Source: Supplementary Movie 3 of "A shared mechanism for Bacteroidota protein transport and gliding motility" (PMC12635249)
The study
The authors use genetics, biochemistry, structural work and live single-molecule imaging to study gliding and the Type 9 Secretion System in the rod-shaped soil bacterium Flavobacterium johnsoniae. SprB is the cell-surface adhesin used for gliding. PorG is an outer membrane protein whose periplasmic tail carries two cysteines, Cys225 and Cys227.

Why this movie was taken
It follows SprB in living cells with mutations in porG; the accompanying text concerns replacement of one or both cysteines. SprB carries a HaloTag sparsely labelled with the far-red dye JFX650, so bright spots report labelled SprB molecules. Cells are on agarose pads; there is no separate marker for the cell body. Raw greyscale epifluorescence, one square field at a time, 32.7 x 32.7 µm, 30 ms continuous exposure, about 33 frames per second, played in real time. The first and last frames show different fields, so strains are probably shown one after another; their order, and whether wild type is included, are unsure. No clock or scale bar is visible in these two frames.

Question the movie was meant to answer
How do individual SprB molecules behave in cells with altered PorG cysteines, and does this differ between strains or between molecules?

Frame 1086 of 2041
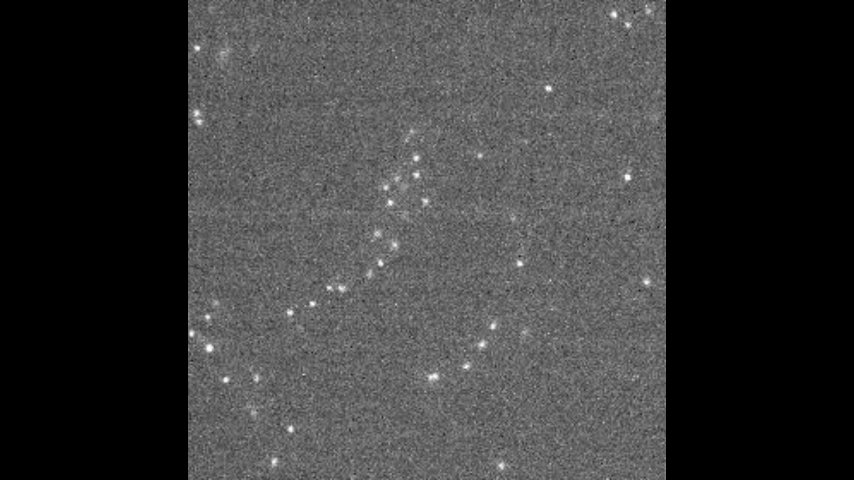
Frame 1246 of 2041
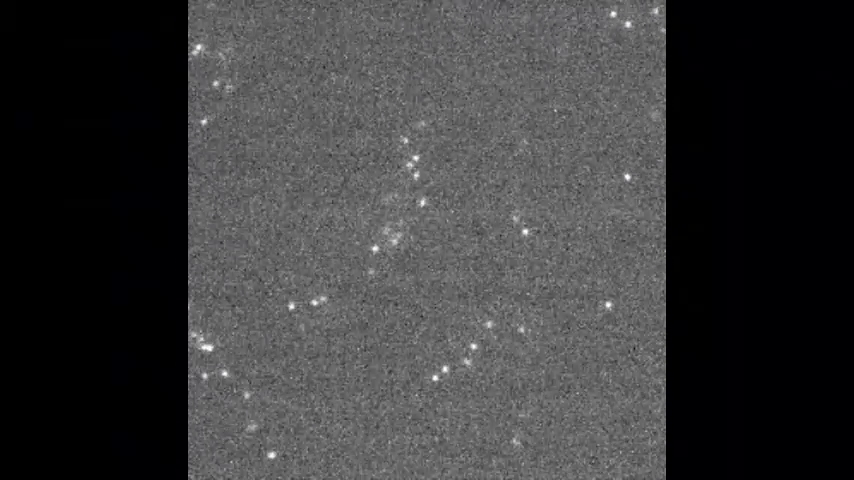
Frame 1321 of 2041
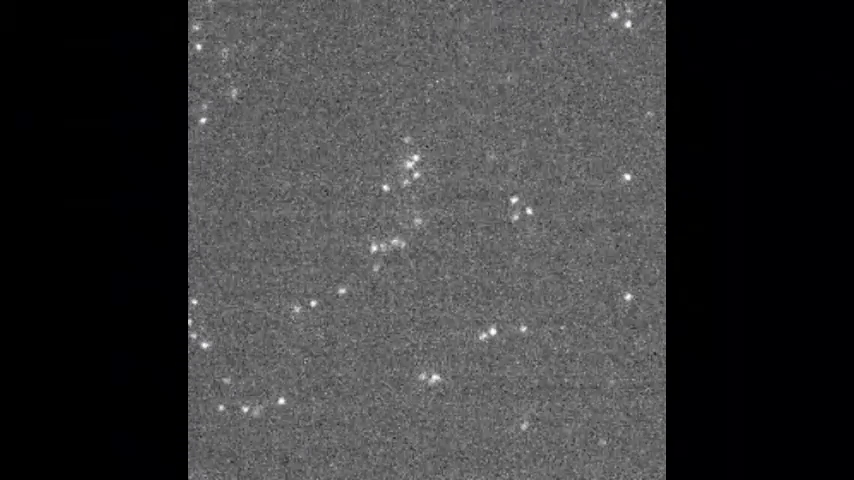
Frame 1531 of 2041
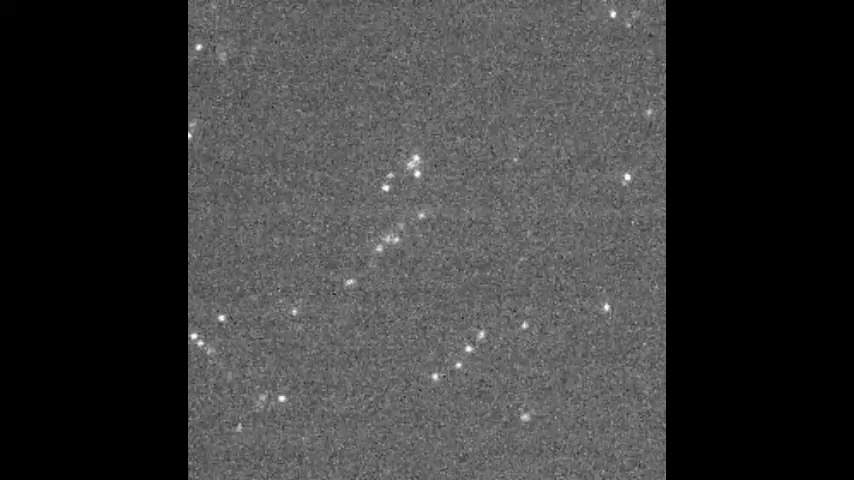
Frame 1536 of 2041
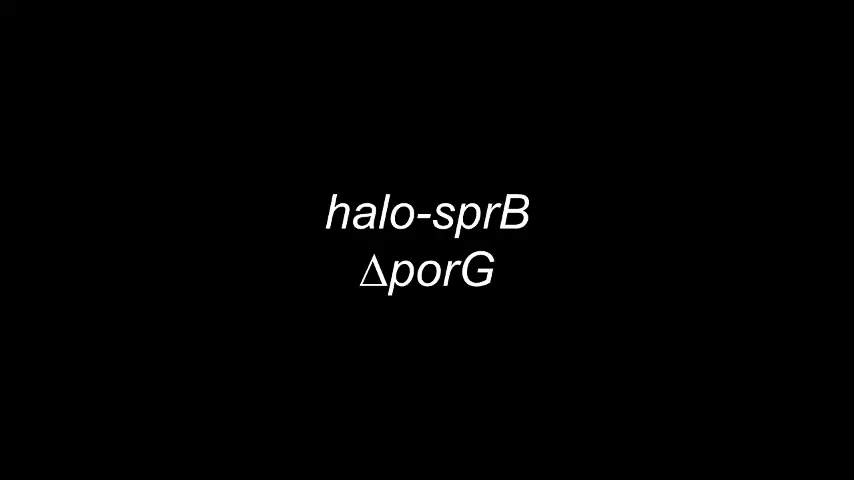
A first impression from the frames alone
Losing both cysteines lowers the chance that SprB is driven, but not the speed when it is driven. Seen: driven SprB in the double mutant still strokes at about 2–2.5 µm/s, like both single mutants, yet SprB exceeds 1 µm/s for only 26% of followed time. Nearby SprB wanders or stays fixed. Inference: the motors and track seem intact, and the cysteines set whether SprB is engaged rather than how fast the track runs. A weakened motor or lower proton motive force should instead slow every molecule. This would make any PorG bond a coupling or assembly stabiliser, not a force-transmitting part.

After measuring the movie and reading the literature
Fewer SprB molecules driven, at normal speed
In the one field shown of cells whose PorG lacks both cysteines, fewer labelled SprB molecules are carried along the cell, but those carried move about as fast as in wild type; the paper already says movement survives and blames poor export of SprB, and this movie cannot tell poor export from poor grip on the track.

What cannot be tested comes first: the movie has one field per strain and nothing that separates SprB on the surface from SprB still in the periplasm. The cause of a low driven fraction therefore stays open.

F. johnsoniae glides by running the adhesin SprB along a track under its outer membrane. PorG, a part of the export machine, is bonded through its cysteines to the track protein GldK. The first reader saw that without both cysteines fewer SprB molecules are driven, though at normal speed, and inferred that the cysteines set engagement with the track.

The observation holds for this field. Driven SprB in the double mutant moves at a median 2.29 µm/s, against 2.11 in wild type. Averaged over cell-sized track clusters, it is 2.00 (8 clusters) against 2.07 (11), which rules out slowing of more than roughly 20%. One molecule in Movie 4 gives 2.27. The same measurement does see slower SprB in gldK C285S, at 1.34. The driven fraction is 0.13 against 0.54, and 3 of 11 clusters are driven at least half the time against 8 of 12. ΔporG has 0 of 19. Thresholds and early and late halves agree. The reader's 26% is generous: step-by-step scoring gives 28%, but ΔporG then scores 21%.

The inference is half supported. Normal speed argues against a weakened motor. Engagement does not follow, because the fraction pools all labelled spots, exported or not. The source paper gives the simpler account: export is only partial in the double mutant (Fig. 4c), SprB still moves in continuous helical paths, movement does not need the PorG-GldK bond, and gliding most likely fails because less adhesin is exported. SprF, not PorG, ties SprB to the track (Fig. 7).

Three measurements go against export as the whole story. C225S exports SprB almost normally in Fig. 4c, yet its driven fraction here is 0.23. The double mutant's undriven spots are immobile for 56% of time and fast for 8%, against 37% and 15% in ΔporG. Apparent pauses after driving are more frequent than in wild type (11 in 39 s against 1 in 161 s), although only 1 in 29 s remains at the strictest threshold. Single fields, stuck dye and crowded tracks could produce each of these, so I put export as the main cause at about 0.70 and engagement at about 0.15.

No speed or driven-fraction plot appears in the figures and supplement pages I opened, and the review file says trajectories are exemplar. The unchanged speed is a modest number added to a published conclusion. Labelling only surface SprB, over many fields, would decide what is left.

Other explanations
1. PorG cysteines set whether exported SprB engages the track (first reader), as main cause: about 0.15. For: lower fraction in C225S despite near-complete export; pauses 11 in 39 driven s v 1 in 161 s in WT at threshold 5 (10/41 at 4, 9/35 at 7). Against: only 1 in 29 s at threshold 9, and track swaps in crowded chains were not excluded; SprF, not PorG, is bound to SprB and to GldK (Fig. 7b); active clusters exist.
2. Weaker motor or lower proton motive force slowing all molecules: about 0.04. Speed is near normal by molecule and by cluster; slowing below about 20% is not excluded.
3. Changed track shape with mid-cell reversals (reported by the paper in all three cysteine mutants): real, but I did not measure it; unlikely to explain the 18 of 35 long tracks with no driven window. Contributor.
4. Field sampling, crowding or stuck dye: about 0.1 that the fraction drop is mainly this. The 3-of-11 v 8-of-12 cluster difference is small-sample, one field each.

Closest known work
Nearest: PMC12635249 (source, opened): states that movement persists without the cysteines and that export falls; gives no speeds or fractions. Left as new: a near-normal speed figure (8 clusters, one field, plus one molecule in Movie 4) and a driven fraction. PMC8986121 (opened, passages): gldL E59A secretes SprB but its motion is abolished, so export and motion can be separated; a motor mutant. PMC9870892 (opened, passages): SprB at about 1.2 and 2.4 µm/s on one cell, mid-cell U-turns ~0.07 per min per SprB; no PorG. PMC12239597 (abstract opening only): rotation direction; different question.

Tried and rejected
Pauses as an engagement rate: not usable, 11 events at threshold 5 but 1 at threshold 9. Mobility of non-driven spots as an export marker: ΔporG and double overlap. Single-step >1 µm/s as drive: ΔporG scores 21%. Faster speed mode in the double (2.65 v 2.15 µm/s): dropped, cluster means are 2.00 v 2.07. My earlier hand-drawn regions (two giving 46% of driven windows, driven 70% and 64%; central chain 5%) are replaced by the cluster count. Bleaching: early and late halves agree. Duplicate frames: only in title cards. Side result, not pursued: gldK C285S is slower; single field, different frame sampling, temperature untested.

